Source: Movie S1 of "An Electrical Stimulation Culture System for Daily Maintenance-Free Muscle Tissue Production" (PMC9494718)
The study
The authors build a culture system that combines automatic medium replacement with electrical stimulation to grow tissue-engineered muscles (TEMs) from the mouse myoblast line C2C12 in collagen gel with Matrigel, and they test how the tissues perform as possible actuators for biohybrid devices.

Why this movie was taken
It belongs to the basic testing of TEMs cultured without electrical stimulation. The TEM is the strip joining two white PTFE pillars (about 2 mm in diameter and 15 mm long). During culture it was held at 10 mm; here it is in a free state, with its length not held constant. The metal plates in the dish are the Pt electrodes. Trains of monopolar pulses (10 ms wide, 10 ms apart, for 2 s) are applied every 10 s, at the settings used for the tetanus force tests. Single colour-camera view, no fluorescent marker. Scale bar 5 mm; no clock is printed and the frame interval is not stated.

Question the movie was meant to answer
Does the length of the unrestrained TEM change over the recording, and if so when, by how much, and how does this relate to the pulse trains?

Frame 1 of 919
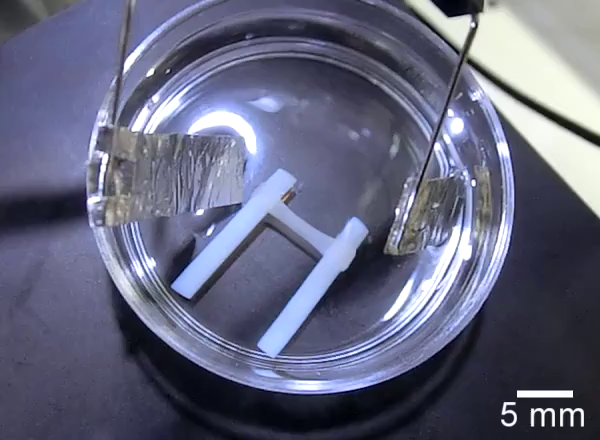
This is an engineered skeletal muscle. C2C12 myoblasts in collagen–Matrigel gel fuse into multinucleated myotubes, and tension between fixed ends normally aligns them along the strip. The cells' own actomyosin traction also compacts the gel, which fits the narrow waist and the flared ends wrapped around the two pillars here.

In C2C12 myotubes generally, a field pulse between the Pt electrodes depolarises the membrane, the sarcoplasmic reticulum releases Ca²⁺, and myosin pulls on actin. Pulses 10 ms wide and 10 ms apart arrive at about 50 Hz. Another C2C12 muscle preparation reached its peak force at 35 Hz (PMC9421439), so twitches should fuse into tetanus here. Ca²⁺ reuptake should relax the muscle between the 2 s trains.

With its length no longer held, the tissue must work only against its own matrix stiffness and the drag and friction of the pillars. No opposing muscle or external spring is visible, so the test is whether it shortens with each train and stays short, or whether its own elasticity can push the pillars apart again.

The strip is intact and looks straight, spanning about 6.8 mm between the pillars' facing sides when scaled by the 15 mm pillars (about 6.4 mm by the scale bar). That is below the 10 mm culture length, so it has probably already recoiled under stored passive tension, although how the 10 mm was measured matters. One frame cannot show whether it is contracting.

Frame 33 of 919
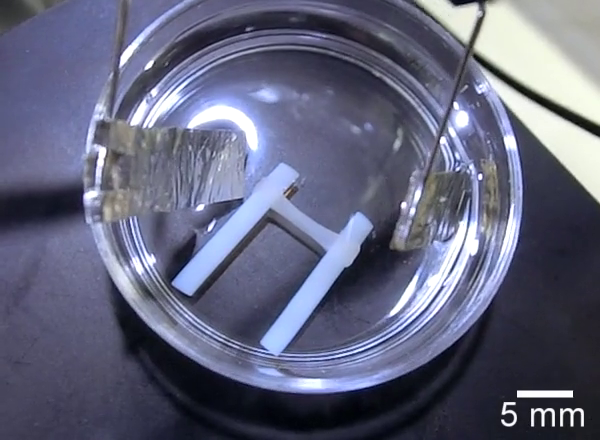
The muscle holds its length over this interval, with no visible contraction. The pillars keep their spacing and angle, and the strip stays taut and straight. Everything, including the dish, looks about 2% larger by the end because the camera view shifts, so the strip is best judged against the 15 mm pillars rather than the fixed scale bar. A shortening of a percent or so could still be hidden.

The myotubes are probably at rest between trains: 8 s of every 10 s cycle is unstimulated, and at ordinary video speed these frames would cover only about a second. If a train did fall here, its force was too small to overcome the matrix and the pillars' friction visibly.

The pillars sit closer together at the tissue-bearing end than at their free ends. This fits a standing pull from resting cell traction and elastic recoil, which would pivot them inward, though the way they were laid down could also explain it.

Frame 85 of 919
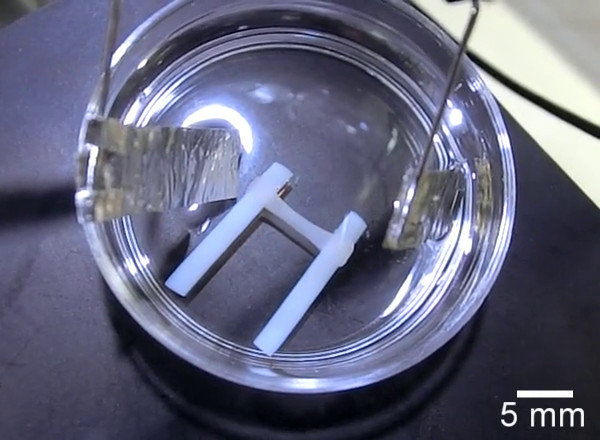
The muscle still holds its length, and no contraction–relaxation cycle is visible. The spacing between the pillars stays the same within about 1% at both the tissue-bearing and free ends. They drift with the dish and electrodes, so that movement belongs to the camera rather than to the tissue. The waist and the flared attachments also keep their form, with no visible slipping or tearing at the pillars.

This steadiness suggests that the standing inward pull, whether from resting traction or elastic recoil, is balanced by the matrix and by friction beneath the pillars. If the pull still exceeded that resistance, the pillars should creep together, though very slow creep would escape notice over this interval.

At ordinary video rates, all 85 frames would span only about 3 s, so the myotubes may simply not have received a train yet. The lack of response therefore does not show that they are inexcitable or weak.

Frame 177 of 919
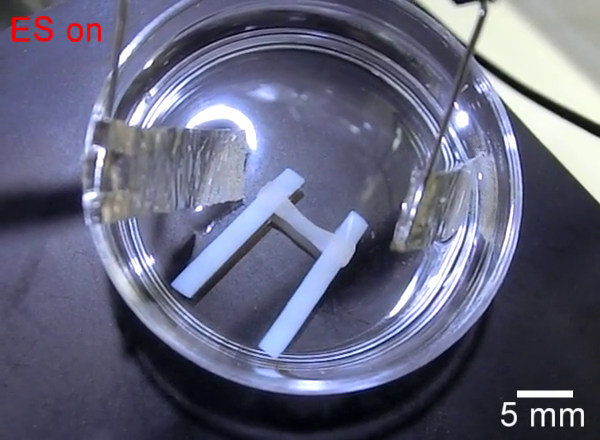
The myotubes are now contracting in a fused tetanus. The on-screen marker shows stimulation starting at about frame 140. The muscle is still at its resting length then, completes about three quarters of its shortening within the next six to eight frames, and settles on a plateau by frame 177. The gap it spans has narrowed by about 14%, from 6.8 to 5.9 mm against the pillars' length. No ripple is visible on the plateau, although the camera is too slow to follow single pulses. The tissue-bearing ends of both pillars swing inward while their free ends barely move: the pillar overlapping an electrode moves first and fast, and the other is dragged in more gradually, probably because it meets more friction. Active force now exceeds the friction and matrix resistance that balanced the resting pull.

This confirms that the earlier stillness was pre-stimulus rest. Repeated depolarisation probably keeps cytosolic Ca²⁺ high, so myosin cross-bridges keep cycling and tension summates; pillar drag would slow the visible shortening. The Pt surfaces turn frosted, probably with electrolysis gas, which fits current flowing, but the smooth inward pivot suits muscle force better than bubble-driven motion. Whether the muscle re-lengthens remains untested.

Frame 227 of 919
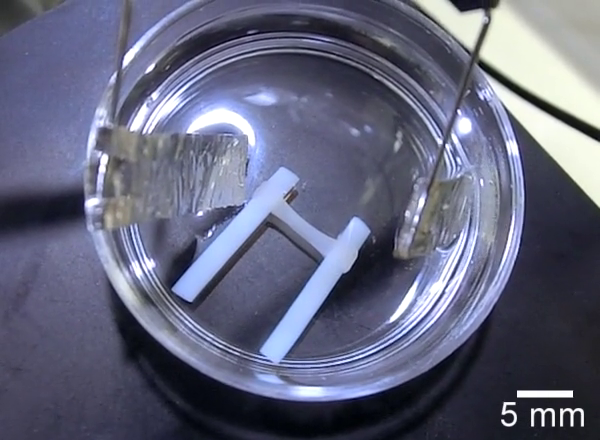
The muscle has relaxed and re-lengthened after the train ended. It holds its shortened length while the stimulation marker is on. The marker disappears at about frame 200, the length stays put for two or three more frames, and the tissue-bearing pillar ends then swing apart: most of the return is done by frame 207, followed by a slow tail. By frame 227 the gap is 6.6 mm, about four fifths of the way back and still 0.2 mm short of its original rest. The marker was on for about 60 frames; if that is the stated 2 s, the video runs at about 30 frames per second and the fast phase takes about a quarter of a second.

With depolarisation over, SERCA pumps probably return Ca²⁺ to the sarcoplasmic reticulum and cross-bridges detach. Detachment only ends the pull, so something must push the pillars outward, most likely elastic recoil of the compressed matrix and deformed attachments. The pillars do not share the return. The one overlapping an electrode swings slightly past its starting position, while the other stays mostly where the tetanus dragged it. That suits a tissue that pushes its two ends apart, with friction deciding which end moves, better than pillars that each settle back by their own weight. The Pt frosting is fading too, consistent with current stopping.

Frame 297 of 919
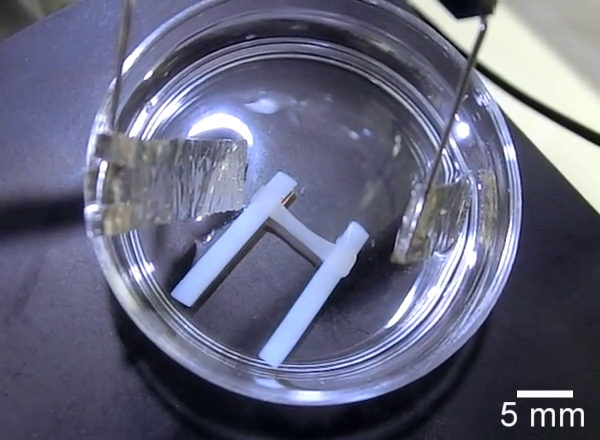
The muscle is resting between trains after finishing the slow tail of its re-lengthening. The gap widens by only about another 0.05 mm after frame 227, mostly by frame 265, and then holds near 6.65 mm. The free ends keep their spacing, and the small shared shift of the pillars, dish and electrodes comes from the camera. The stimulation marker stays off, and no twitch or after-contraction appears, so this tissue shows no visible spontaneous beating at this scale.

The muscle has not quite returned to its first rest of 6.8 mm: the first tetanus leaves it about 2% shorter. The pillar that was dragged inward stays there, so friction has probably stopped the matrix's recoil short of the original spacing, although some lasting strain in the gel or its attachments could contribute. The myotubes have probably cleared their cytosolic Ca²⁺, with remaining recoil balanced by passive tension, resting traction and pillar friction.

At about 30 frames per second this interval lasts a little over 2 s, well within the 8 s pause. If the 10 s cycle holds, the next train should start around frame 440 and will test whether the shortening repeats.

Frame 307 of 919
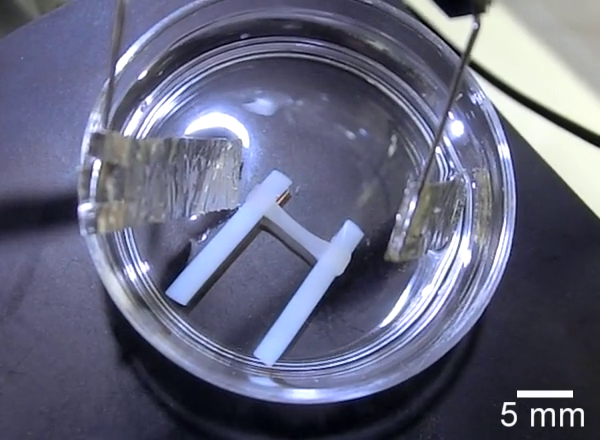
The muscle is still at rest between trains, with no visible change in length. The spacing and angle of the pillars hold to within measurement error (1–2%), and they shift together with the dish and both Pt electrodes, so that small movement comes from the camera. The stimulation marker stays off and the attachments around the pillars keep their form.

At the estimated 30 frames per second, this interval lasts only about a third of a second. It adds little beyond showing that the recovered length is still stable roughly 3.5 s after the train ended, with no spontaneous twitch or delayed creep large enough to see. The myotubes are probably still at low cytosolic Ca²⁺, with passive forces and pillar friction in balance. Whether the shortening can be repeated remains for the next train to show.

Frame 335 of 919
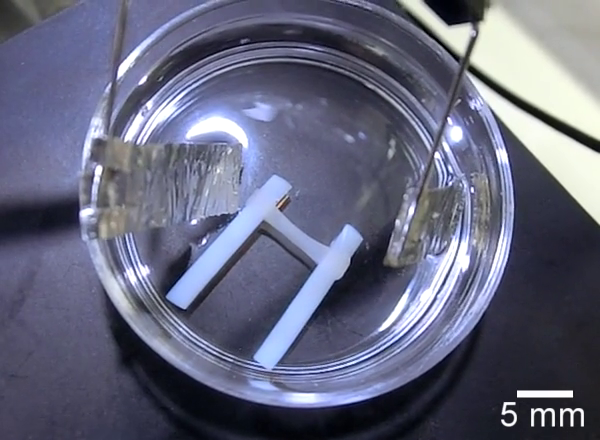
The muscle is still resting at its recovered length, with no visible contraction or further re-lengthening. The pillars keep their spacing at both the tissue-bearing and free ends to within about 1–2%. Their slight shift is shared by the dish and the Pt electrodes, so it comes from the camera. The stimulation marker stays off.

By the estimated 30 frames per second, this is roughly 4.5 s after the train ended, a little over halfway through the 8 s pause. The steady gap near 6.65 mm shows that the slow rebound is now over, and that the small shortening left by the tetanus is neither growing nor fading visibly. The myotubes probably remain at low cytosolic Ca²⁺, with few force-producing cross-bridges, while passive tension, matrix stiffness and pillar friction hold the length. Because friction could mask small changes in tension, a steady length does not prove that the tension itself is constant.

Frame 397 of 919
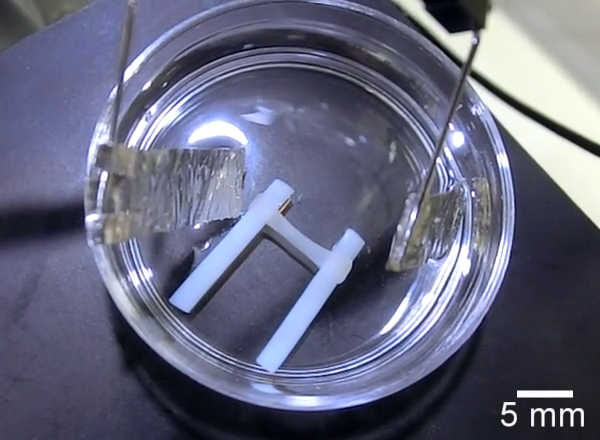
The muscle is still relaxed and holds its recovered length, with no contraction, spontaneous twitch or slow creep large enough to see. The pillars keep their spacing at both the tissue-bearing and free ends within about 1–2%, while they shift together with the dish and both Pt electrodes, so that movement comes from the camera. The stimulation marker stays off.

At the estimated 30 frames per second, this is about 6.5 s after the train ended, so the length has now been steady through most of the pause. That fits a shortening that depends on stimulation, with little sign of slow after-contraction. The myotubes have probably had ample time to restore their ion gradients and refill the sarcoplasmic reticulum with Ca²⁺, although a steady length cannot show this. If the cycle holds, the next train is due in a second or so; a smaller shortening then could point to fatigue or incomplete recovery.

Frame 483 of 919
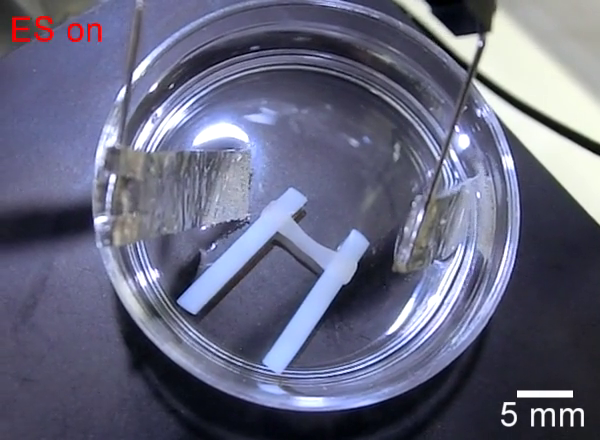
The second train drives the muscle into another fused tetanus, so the shortening repeats. Stimulation starts at about frame 440, 300 frames after the first onset, matching a 10 s cycle at roughly 30 frames per second. The muscle is still at rest at frame 440, has done most of its shortening by frame 454, then holds without visible relaxation. The gap narrows by about 0.8 mm (12%), a little less than the 0.9 mm of the first train, but it ends at the same plateau of about 5.9 mm. The difference lies in the start, since the muscle began this train already 2% shorter.

Reaching the same contracted length suggests that eight seconds of rest restored excitability and releasable Ca²⁺, with no visible fatigue. The plateau probably marks active force balanced by matrix compression and pillar resistance, rather than a loss of activation. The pillar overlapping an electrode now does nearly all the pivoting, whereas both moved in the first train; since the strip pulls equally on both, the other probably meets more friction in the position it was dragged to. The Pt surfaces frost again, consistent with current flowing.

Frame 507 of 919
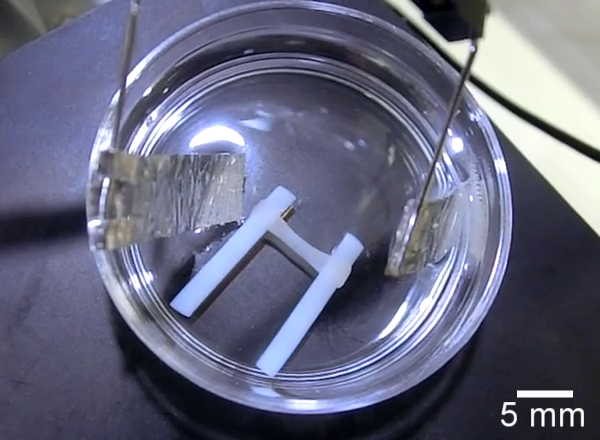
The muscle is relaxing from its second tetanus, and re-lengthening begins only once the drive stops. It stays shortened through frame 499 with the stimulation marker still on. The marker goes off at about frame 500, the muscle has hardly moved by frame 503, and by frame 507 the gap has reopened by roughly 0.55 mm to 6.4 mm, about 70% of the shortening in this train. The free ends keep their spacing, so the pillars pivot back.

At the estimated 30 frames per second, there is a lag of about 0.1 s and then most of the return within another tenth or so, matching the fast phase after the first train. Calcium reuptake and cross-bridge detachment probably set the lag and are largely done within it, releasing elastic recoil that outweighs drag at first.

The pillar overlapping the electrode again does nearly all the moving, supporting unequal friction. The sustained plateau argues against marked fatigue within a train. The remaining 0.2 mm or so, and whether any residual shortening is added, need later frames.

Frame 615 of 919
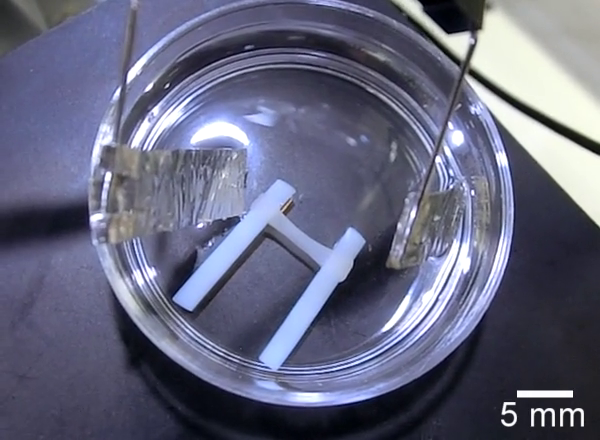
The muscle is back at rest after finishing its re-lengthening with a slow tail. From frame 507 the gap widens by a further 0.25 mm, quickly at first and then over a second or two, and settles near 6.65 mm. That is the same length from which the second train began, so the second tetanus adds no measurable residual to the 2% left by the first. The stimulation marker stays off and no spontaneous twitch appears.

The cloud over the Pt electrode, probably electrolysis gas, is densest around frame 507, thins by about frame 543 and clears by about frame 600. The muscle had already made most of its return while this cloud was dense, which strengthens the case that cross-bridge detachment and elastic recoil, rather than bubbles, set the pillar motion.

The tail probably reflects viscous creep of the gel and slow sliding against friction. The myotubes are probably keeping cytosolic Ca²⁺ low, with matrix stiffness, passive tension and friction again in balance. If the cycle holds, a third train should start around frame 740.

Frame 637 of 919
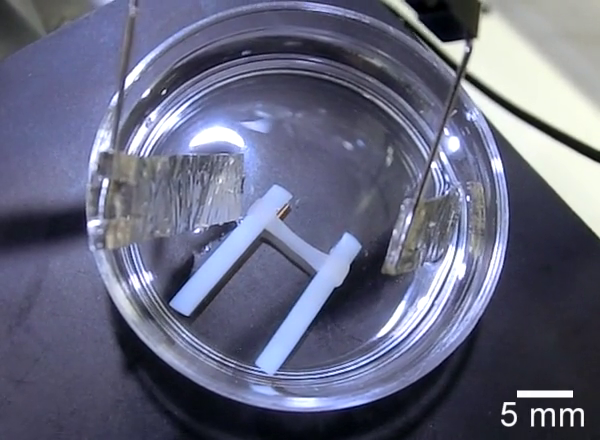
The muscle is still resting at its recovered length, with no visible contraction, spontaneous twitch or creep. The pillars keep their spacing at both the tissue-bearing and free ends within about 1–2%. They shift together with the dish and both Pt electrodes, so that movement comes from the camera. The stimulation marker stays off.

At the estimated 30 frames per second, this interval lasts about 0.7 s and ends roughly 4.5 s after the second train, about the same point in the pause as frame 335 after the first. The muscle is quiet at the same gap as then, near 6.65 mm, so the second tetanus has left no added contracture or after-contraction. The myotubes are probably at low cytosolic Ca²⁺ with few force-producing cross-bridges, although pillar friction could hide small changes in tension. Whether a third train shortens the muscle as much remains to be seen.

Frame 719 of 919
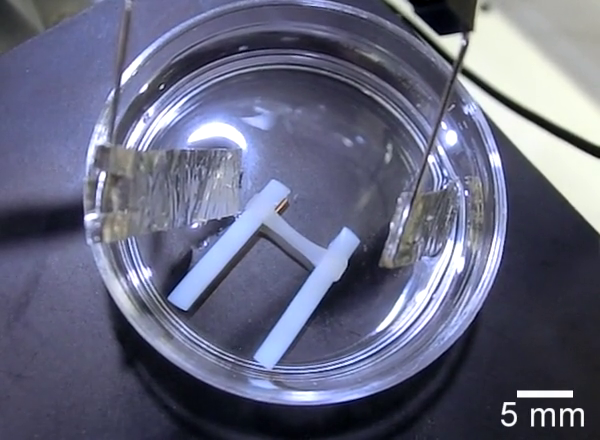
The muscle stays relaxed through nearly all of its second pause, with no visible twitch, creep or early contraction. The pillars keep their spacing at both the tissue-bearing and free ends within about 1–2%, and their small drift is shared by the dish and both Pt electrodes, so it comes from the camera. The stimulation marker is still off at frame 719, roughly 7 s after the second train ended at the estimated 30 frames per second.

The muscle will therefore probably meet the third train, due around frame 740, at essentially the same length (a gap near 6.65 mm) from which it began the second. That matters for the comparison: a smaller shortening would then point to fatigue or altered pillar friction rather than to a shorter starting length, which did reduce the second response relative to the first. Two quiet pauses also support the view that visible shortening depends on stimulation, although small changes in resting tension could still be hidden by friction.

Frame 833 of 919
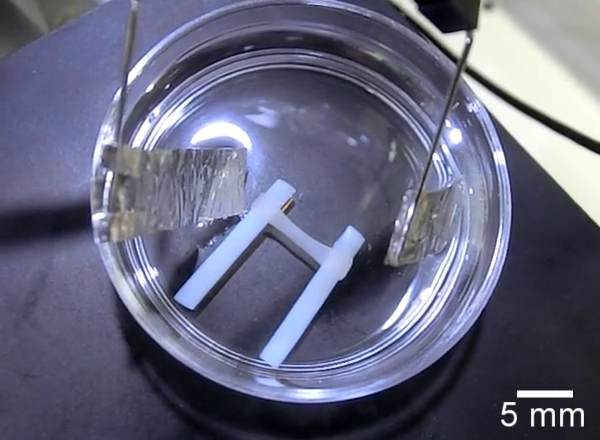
The third train drives the muscle through a full tetanus and release, starting from the same length as the second. Stimulation begins at about frame 740, 10 s after the second onset. By frame 757 most of the shortening is done, and the muscle then holds through frame 795. The gap narrows by about 0.8 mm (12%), equal to the second train within a few hundredths of a millimetre and again ending at the 5.9 mm plateau, while the free ends barely move.

The marker goes off at about frame 800, and by frame 814 the muscle has re-lengthened most of the way. By frame 833 the gap is 6.6 mm, within 1% of its value before the train. Dense gas still clouds one Pt electrode at frame 814, so again the return follows the end of activation, not bubble clearance.

The same plateau in all three tetani argues against marked fatigue: Ca²⁺ release and reuptake probably recover well within each pause. The matrix's elastic recoil has now reset the length almost completely after the second and third trains. The residual shortening of about 2% belongs to the first train alone, when the second pillar was dragged inward and did not return, so it looks like one-time settling rather than progressive shortening.

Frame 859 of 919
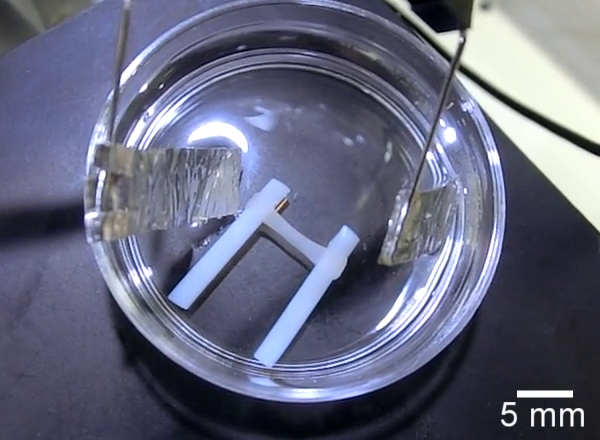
The muscle is resting after its third tetanus and has all but finished re-lengthening, with no visible after-contraction or twitch. The gap gains at most a few hundredths of a millimetre after frame 833. The pillars keep their spacing at both the tissue-bearing and free ends within about 1–2%, and they shift together with the dish and both Pt electrodes, so that movement comes from the camera. The stimulation marker stays off.

At the estimated 30 frames per second, this is about 2 s after the train ended, so the slow tail of the return is nearly over, much as after the earlier trains. Elastic recoil of the matrix has probably almost spent itself against friction and passive tension, with cytosolic Ca²⁺ low again.

On a 10 s cycle the next train would fall around frame 1040, beyond the recording. Three shortenings of 12–14% of the gap, all largely reversible, are therefore probably all this movie will offer, too few to judge fatigue over longer use.

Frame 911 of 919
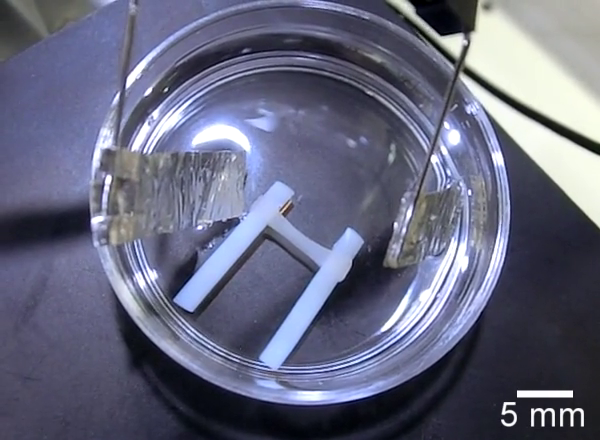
The muscle stays relaxed at its recovered length, with no twitch or after-contraction; any last creep outward amounts to a few hundredths of a millimetre. The pillars keep their spacing at both the tissue-bearing and free ends within about 1–2%. They shift together with the dish and both Pt electrodes, so that movement comes from the camera. The stimulation marker stays off.

At the estimated 30 frames per second, this is about 3.5 s after the third train, and the gap is near 6.65 mm, about 2% below its 6.8 mm at the start. With only eight frames left, the recording's answer is that the unrestrained muscle shortens by 12–14% of the gap during each train and re-lengthens when stimulation stops. The small permanent loss appeared after the first train and did not grow. The myotubes probably supply the pull through Ca²⁺-driven cross-bridge cycling, and the compressed matrix probably supplies the return. Because pillar friction resists both movements, these length changes cannot be read directly as force.

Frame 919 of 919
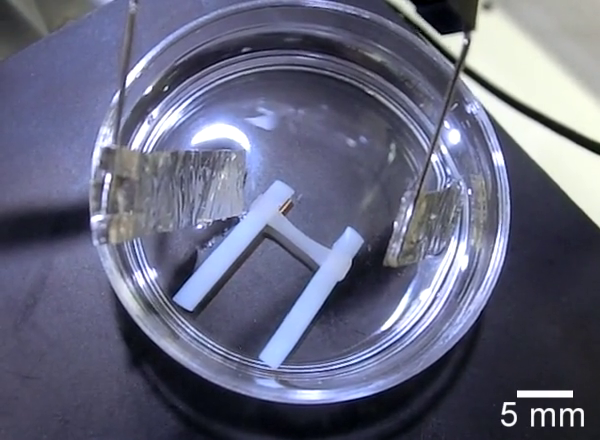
The muscle ends the recording at rest, with no contraction, twitch or creep. The pillars keep their spacing at both the tissue-bearing and free ends within about 1%, any small drift is shared with the dish and Pt electrodes, and the stimulation marker stays off. At the estimated 30 frames per second this adds only about a quarter of a second, ending almost 4 s after the third train, so the recovered state, still about 2% shorter than at the start, is simply holding.

The myotubes are probably at low cytosolic Ca²⁺, with resting traction, matrix stiffness and pillar friction in balance. The third pause is cut short, so a late change before a fourth train cannot be excluded, though the two complete pauses showed none. The movie also cannot separate recoil of the collagen–Matrigel gel from recoil of the myotubes themselves; my attribution of the return to the matrix remains an inference.

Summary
C2C12 myotubes in a collagen–Matrigel strip pull two loose pillars together when field pulses depolarise them. Pulses at about 50 Hz probably keep cytosolic Ca²⁺ high, so twitches fuse into tetanus; another C2C12 muscle preparation peaked at 35 Hz (PMC9421439). No clock is printed, but the 60-frame trains and 300-frame period match the stated 2 s and 10 s at about 30 frames per second, or about 31 s in total.

The muscle rested at a gap of 6.8 mm, scaled by the 15 mm pillars, until the first train began (frame 140, about 4.7 s). It shortened by about 14%, some four fifths of it within 0.3 s, held a plateau while stimulated, then re-lengthened after the train ended (frame 200, about 6.7 s). Release lagged by about 0.1 s, was about three quarters complete within a quarter of a second, and finished with a tail of one to two seconds. The same sequence followed the second train (frames 440–500, from about 14.7 s) and the third (frames 740–800, from about 24.7 s). Between trains the tissue stayed quiet. Cross-bridge detachment probably ends the pull, and elastic recoil probably restores the length.

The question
Yes, the unrestrained muscle changes length, in step with stimulation. The gap shortens by 0.9 mm (14%), 0.8 mm (12%) and 0.8 mm (12%) in the three trains, reaching the same plateau of about 5.9 mm each time, and re-lengthens after each. Frames 141–177, 441–499 and 741–795 show shortening and plateau; frames 203–227, 503–525 and 803–833 show the return. Frame 483 against frames 397 and 719 shows the contrast. The first train leaves the resting gap about 2% shorter (6.65 mm), and the later trains add nothing measurable, which explains the larger first response. The relative changes are clear; absolute sizes carry about 5% uncertainty, because the pillars are oblique and the scale bar gives a slightly smaller gap (6.4 mm at the start). The equal plateaus show no fatigue over three trains, but cannot establish long-term fatigue resistance.

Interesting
First, the muscle re-lengthens without a visible opposing muscle or external spring. In the first train both pillars are drawn in, but on release one stays put while the other swings past its starting position. That suggests that the tissue itself pushes its ends apart, with friction deciding which end moves, rather than each pillar settling back by weight or tilt. I am confident of the return and fairly confident of this asymmetry, but not of whether gel, myotubes or attachments store the recoil. Tests: measure compressive stiffness before and after decellularisation, and repeat with floating pillars.

Second, the rest gap lies well below the 10 mm culture length, and the pillars converge toward the tissue, more so after the first train. This suggests standing tension from cell traction or stored matrix strain. Confidence is moderate, since placement and measurement convention could contribute. Tests: film the release from 10 mm with or without blebbistatin, or after cytochalasin D.

Third, the tissue never twitches between trains; any change in the gap stays below about 1%. This fits a report of negligible spontaneous activity in C2C12 myotubes (PMC10640616), but weak or asynchronous twitches could fail to overcome pillar friction. Confidence is high for whole-strip movement, low for single cells. Test: Ca²⁺ imaging with force recording between trains.

